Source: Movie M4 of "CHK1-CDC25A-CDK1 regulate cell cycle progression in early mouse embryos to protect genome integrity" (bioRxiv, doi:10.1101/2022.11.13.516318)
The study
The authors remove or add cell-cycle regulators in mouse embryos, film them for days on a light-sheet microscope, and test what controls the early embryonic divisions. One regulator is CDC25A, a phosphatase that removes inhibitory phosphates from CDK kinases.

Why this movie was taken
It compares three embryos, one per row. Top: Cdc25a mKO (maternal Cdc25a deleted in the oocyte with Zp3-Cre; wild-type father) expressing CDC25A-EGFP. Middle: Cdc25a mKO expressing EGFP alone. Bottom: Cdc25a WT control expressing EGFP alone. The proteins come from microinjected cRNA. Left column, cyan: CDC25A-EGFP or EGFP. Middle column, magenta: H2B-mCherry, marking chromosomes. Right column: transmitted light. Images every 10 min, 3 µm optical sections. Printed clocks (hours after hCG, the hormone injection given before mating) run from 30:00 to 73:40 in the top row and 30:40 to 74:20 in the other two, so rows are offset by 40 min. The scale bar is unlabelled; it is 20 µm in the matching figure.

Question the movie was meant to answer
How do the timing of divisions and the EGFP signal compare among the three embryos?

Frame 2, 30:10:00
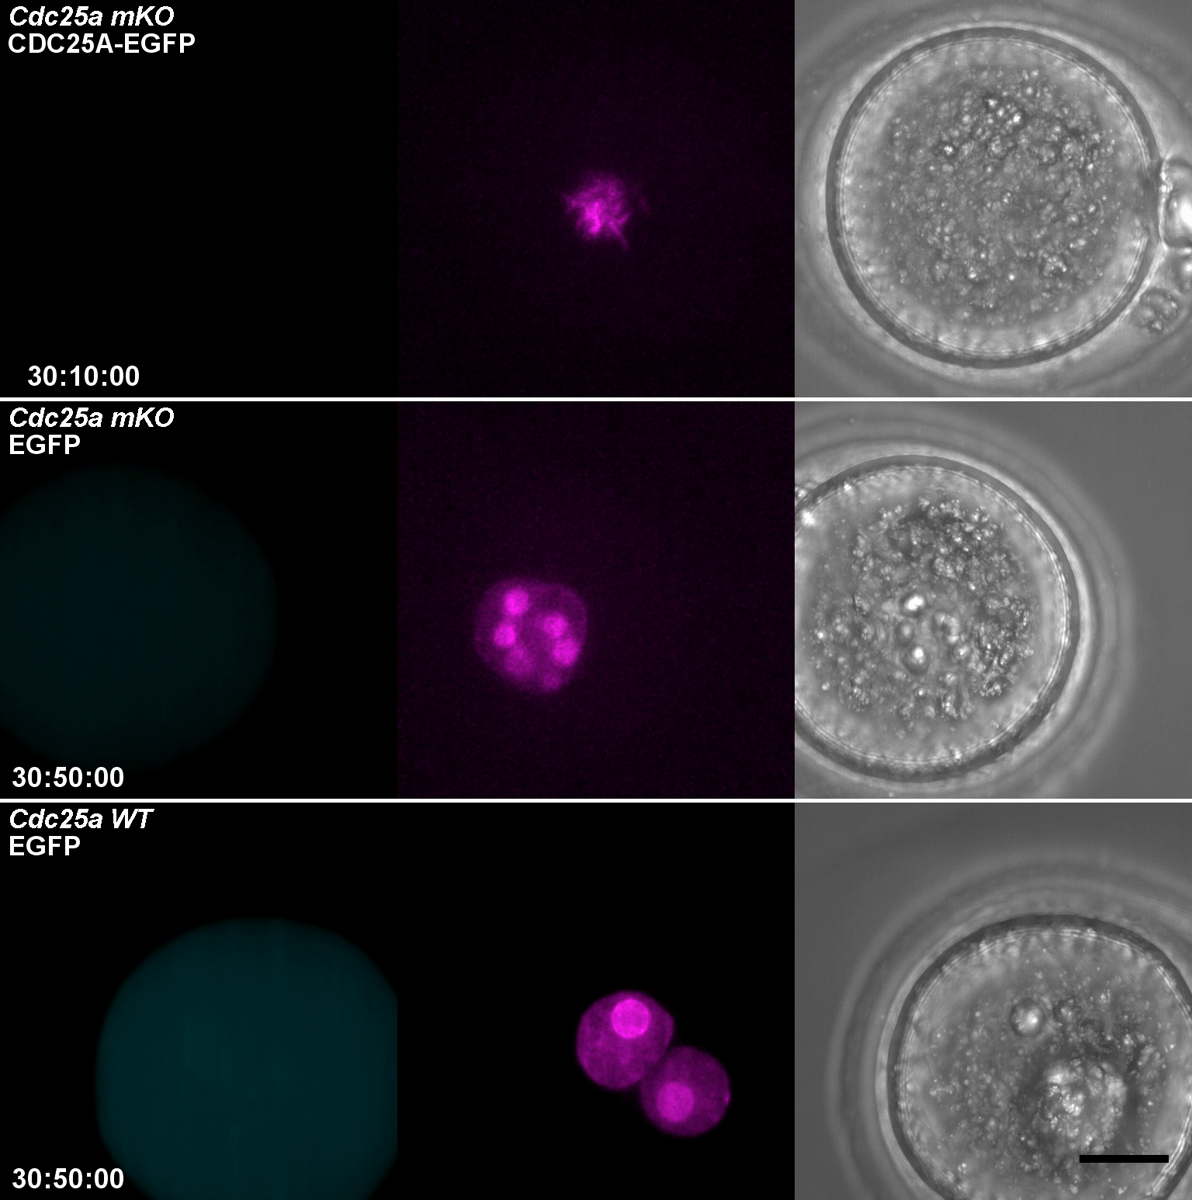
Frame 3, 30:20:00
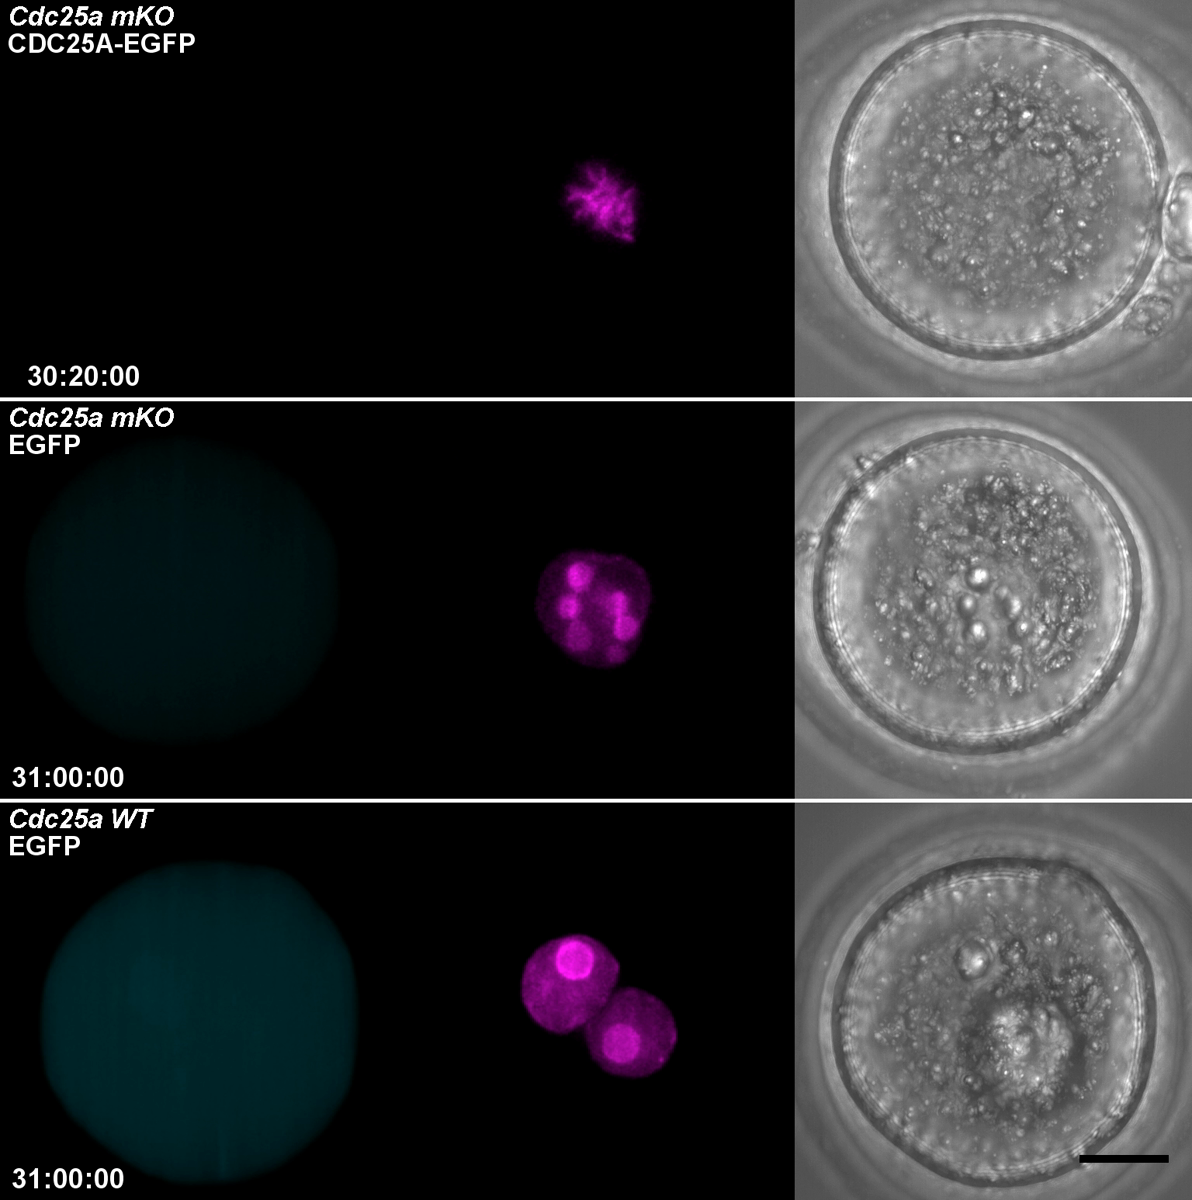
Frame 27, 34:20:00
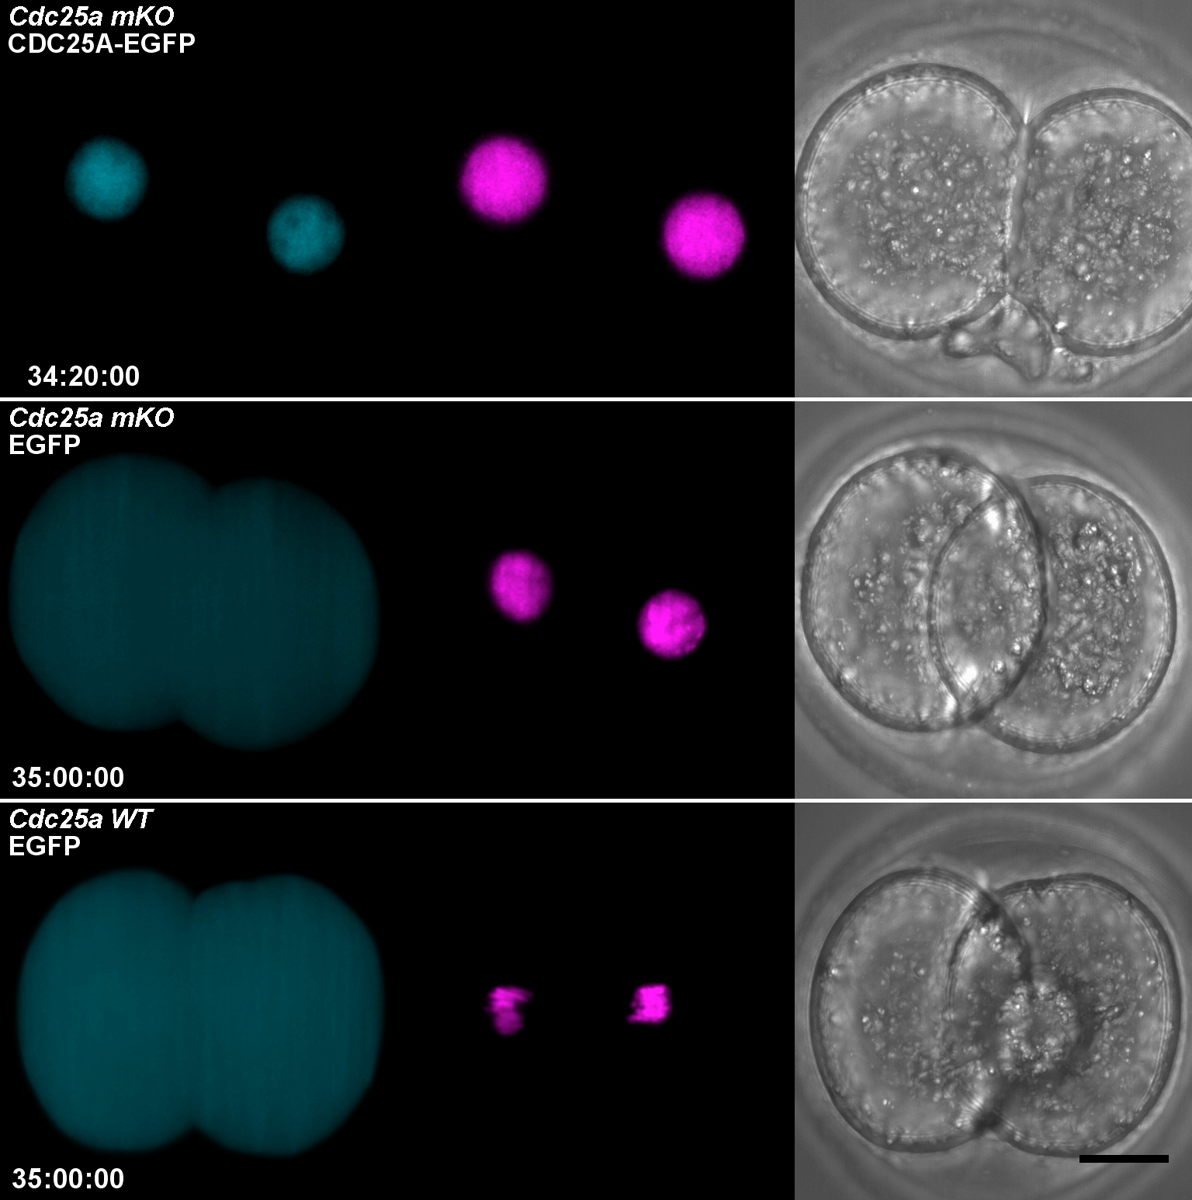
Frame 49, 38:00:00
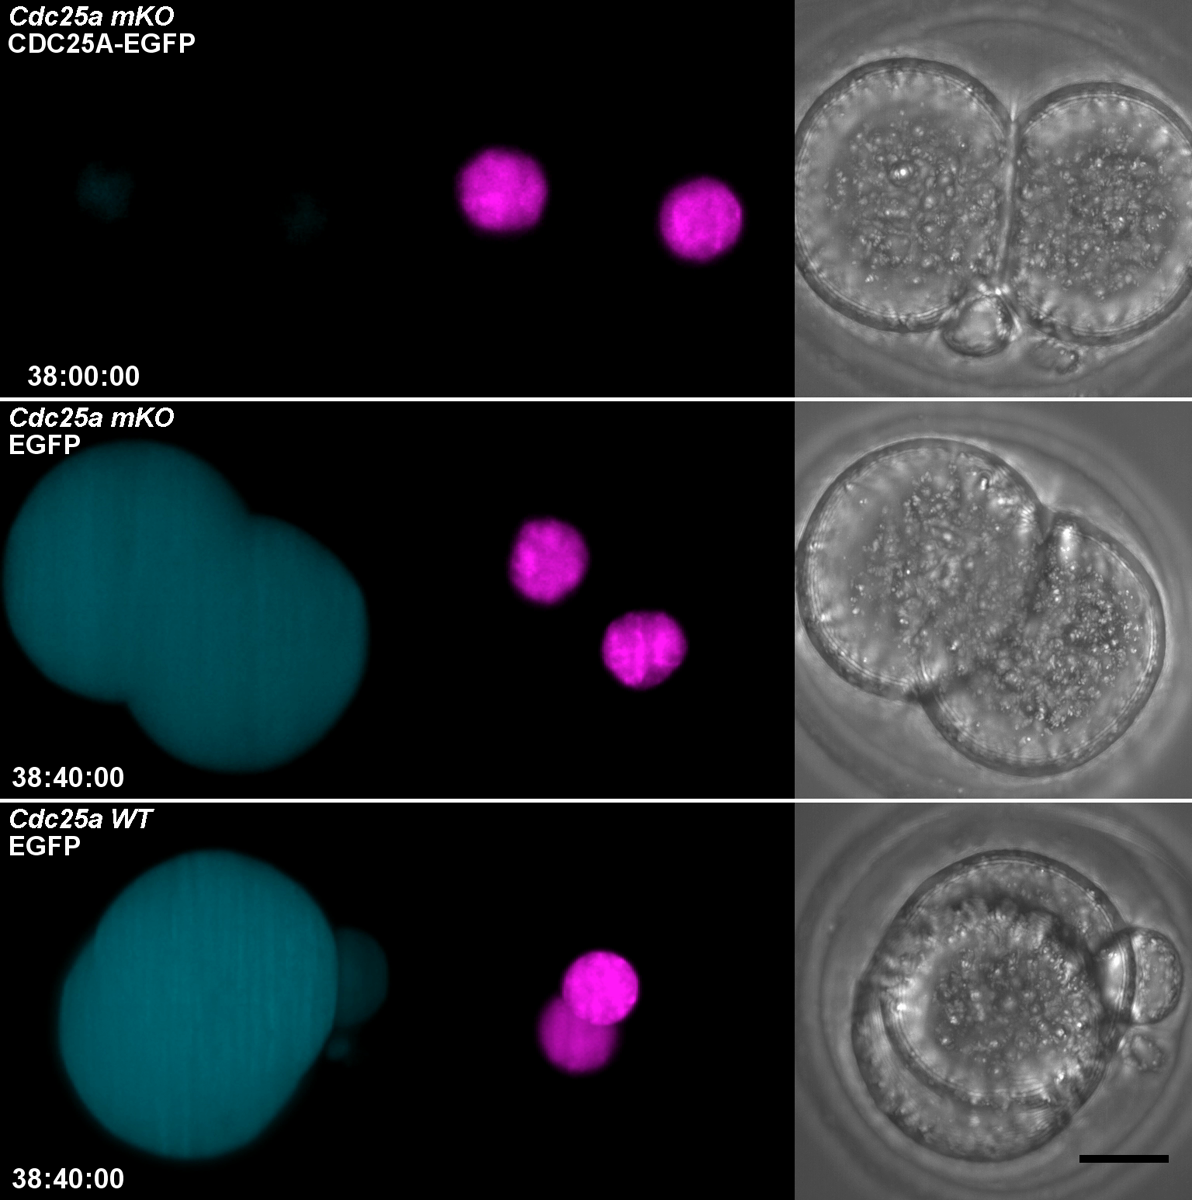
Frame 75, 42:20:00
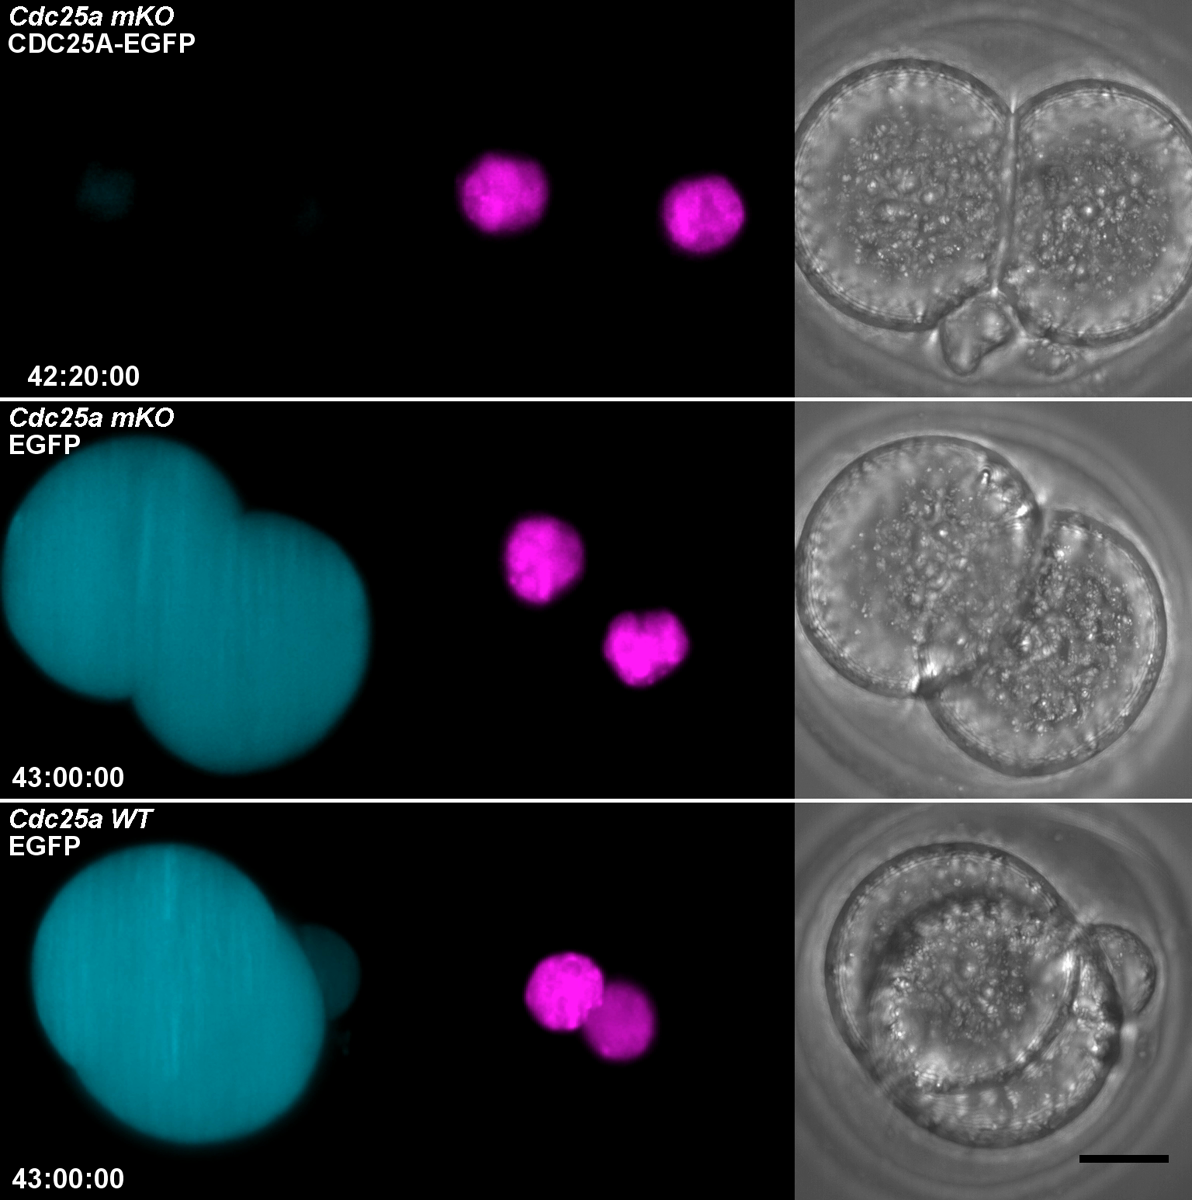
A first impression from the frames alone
CDC25A-EGFP enters the new nuclei in a short pulse and is cleared in early interphase while the cells stay healthy. Frames: the fusion is undetectable during the first mitosis, fills both nuclei as they reform (faint at 32:20, bright by 33:00-33:40), falls to about half by 34:20 and is almost gone by 38:00. H2B-mCherry in the same nuclei stays strong and their size barely changes. Untagged EGFP keeps rising in the other embryos. Known: CDC25A is an unstable protein degraded by SCF-beta-TrCP and APC/C in other cells. Inference: a stage-specific clearance at the start of the long two-cell cycle could help keep CDK1 inhibited. A fading cRNA could also contribute, because the control is a different mRNA in a different embryo.

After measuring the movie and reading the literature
Cell-cycle enzyme pulses in new nuclei, then fades
In one two-cell mouse embryo, an added cell-cycle enzyme floods both new nuclei within an hour of their forming and has mostly faded five hours later, a pulse the source paper already plots for 37 such embryos.

What could not be tested comes first: nothing here shows proteolysis directly. I found no proteasome inhibitor, degron mutant or cRNA measurement for the fusion, and this embryo carries no S-phase marker.

The observation itself is real, in 2 of 2 nuclei of the one CDC25A-EGFP embryo. Signal appears at 32:20, peaks at 33:00, is at half by 34:30 and at 5-10% by 38:00. Nuclei grow by only about a third, and the integrated signal collapses too. Free EGFP rises in 2 of 2 control embryos.

The first reading needs three corrections. 'Undetectable' in mitosis reflects a display that clips to black. Steady H2B-mCherry is not a control, because that channel was autocontrasted. And the fall is not single: both nuclei rise slightly from 38:30 to about 40:30, then drop below the floor by 43-44 h, long before mitosis.

The best explanation is import as nuclei re-form, followed by degradation around S phase. The timing fits the paper's sensor-derived G1 of about 0.9 h and S phase of about 3.3 h, measured in other embryos. EdU shows 44% of embryos still replicating at 41 h, so the end of S phase is loosely placed.

The evidence that CHK1 drives the loss is mixed. In favour, published traces from 8 Chk1-mutant embryos under CDK1 inhibitor stay high longer than the 11 wild-type traces. Against, one of two mutant embryos in M3 loses the signal in both nuclei, with half-times of 2.3-2.5 h against 6-11 h in the wild-type embryo. Without inhibitor, nearly all mutant traces are cut short by early mitosis. The first interpretation did not name CHK1, but its 'regulated proteolysis' rests largely on this.

Falling cRNA remains a live rival: no pulse is visible at later divisions. Against it stand the rebound and one M3 mutant nucleus that refilled at 51 h and was still bright, though fading, at 67 h. That is a single nucleus under inhibitor.

None of this is new. Fig 4F prints this movie, Fig 4G plots pulse, fall and rebound for 37 embryos, Fig 4H plots EGFP, the text states degradation in S phase, and Fig 7G draws the same curve as a model, including the idea that loss restrains CDK1. The pathway is known from frog embryos and cells. Observation confirmed; cause partly supported; already the paper's own result.

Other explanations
1. Falling cRNA or translation with a constitutively short-lived protein: about 20% as main cause of the first fall, about 40% as contributor. For: no visible pulse after later divisions in M4; M3 mKO1 fades without CHK1. Against: rebound in 2 of 2 nuclei; one M3 mKO2 nucleus re-formed at ~51 h, refilled to saturation and was still ~155 at 67 h, though that is 1 nucleus, Chk1 mutant, under inhibitor, itself fading, and stable protein could outlast cRNA. 
2. Photobleaching: about 3%. EGFP rises in 2 of 2 control embryos and the fusion rebounds; exposure settings were not found. 
3. Nuclear growth or export: about 5%. Growth is too small. No cytoplasmic gain is visible in M4, but black clipping would hide one. Where the display is not clipped, M3 mKO2, cytoplasm does rise at envelope breakdown (right cell 9 to 18, left 11 to 18), so dispersal is detectable there. 
4. Focus or display artefact: <3%; raw-signal curves of 37 embryos agree. 
5. Envelope breakdown: excluded for this fall; chromosomes condense only ~51 h.

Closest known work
Nearest: source preprint 10.1101/2022.11.13.516318 (opened): same embryo, same pulse, same degradation reading; nothing substantive left as new. 
PMC5505860 (opened): Xenopus; cites CHK1- and beta-TrCP-dependent Cdc25A degradation after the mid-blastula transition; other animal and stage. 
PMC3048473 (opened): states APC/C acts on Cdc25A at mitotic exit and SCF-beta-TrCP in S and G2; S88F lengthens half-life in cells; no live two-cell curve. 
PMC7574881 (opened): CHK1 in mouse first cleavage; no match for CDC25. 
PMC9606124 (abstract only): beta-TrCP activity constant through the cycle.

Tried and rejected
H2B-mCherry as bleaching control: autocontrasted. Zero signal in mitosis as true absence: display clip. Nuclear growth: integrated signal falls too. M3 as proof that loss needs CHK1: rejected, mKO1 loses the signal in 2 of 2 nuclei; M3 is also saturated at its plateau, so timing of onset is rough. My earlier statement that Chk1 mutants stabilise the fusion until envelope breakdown was too broad and is narrowed. Journal version sought in PMC, not found.

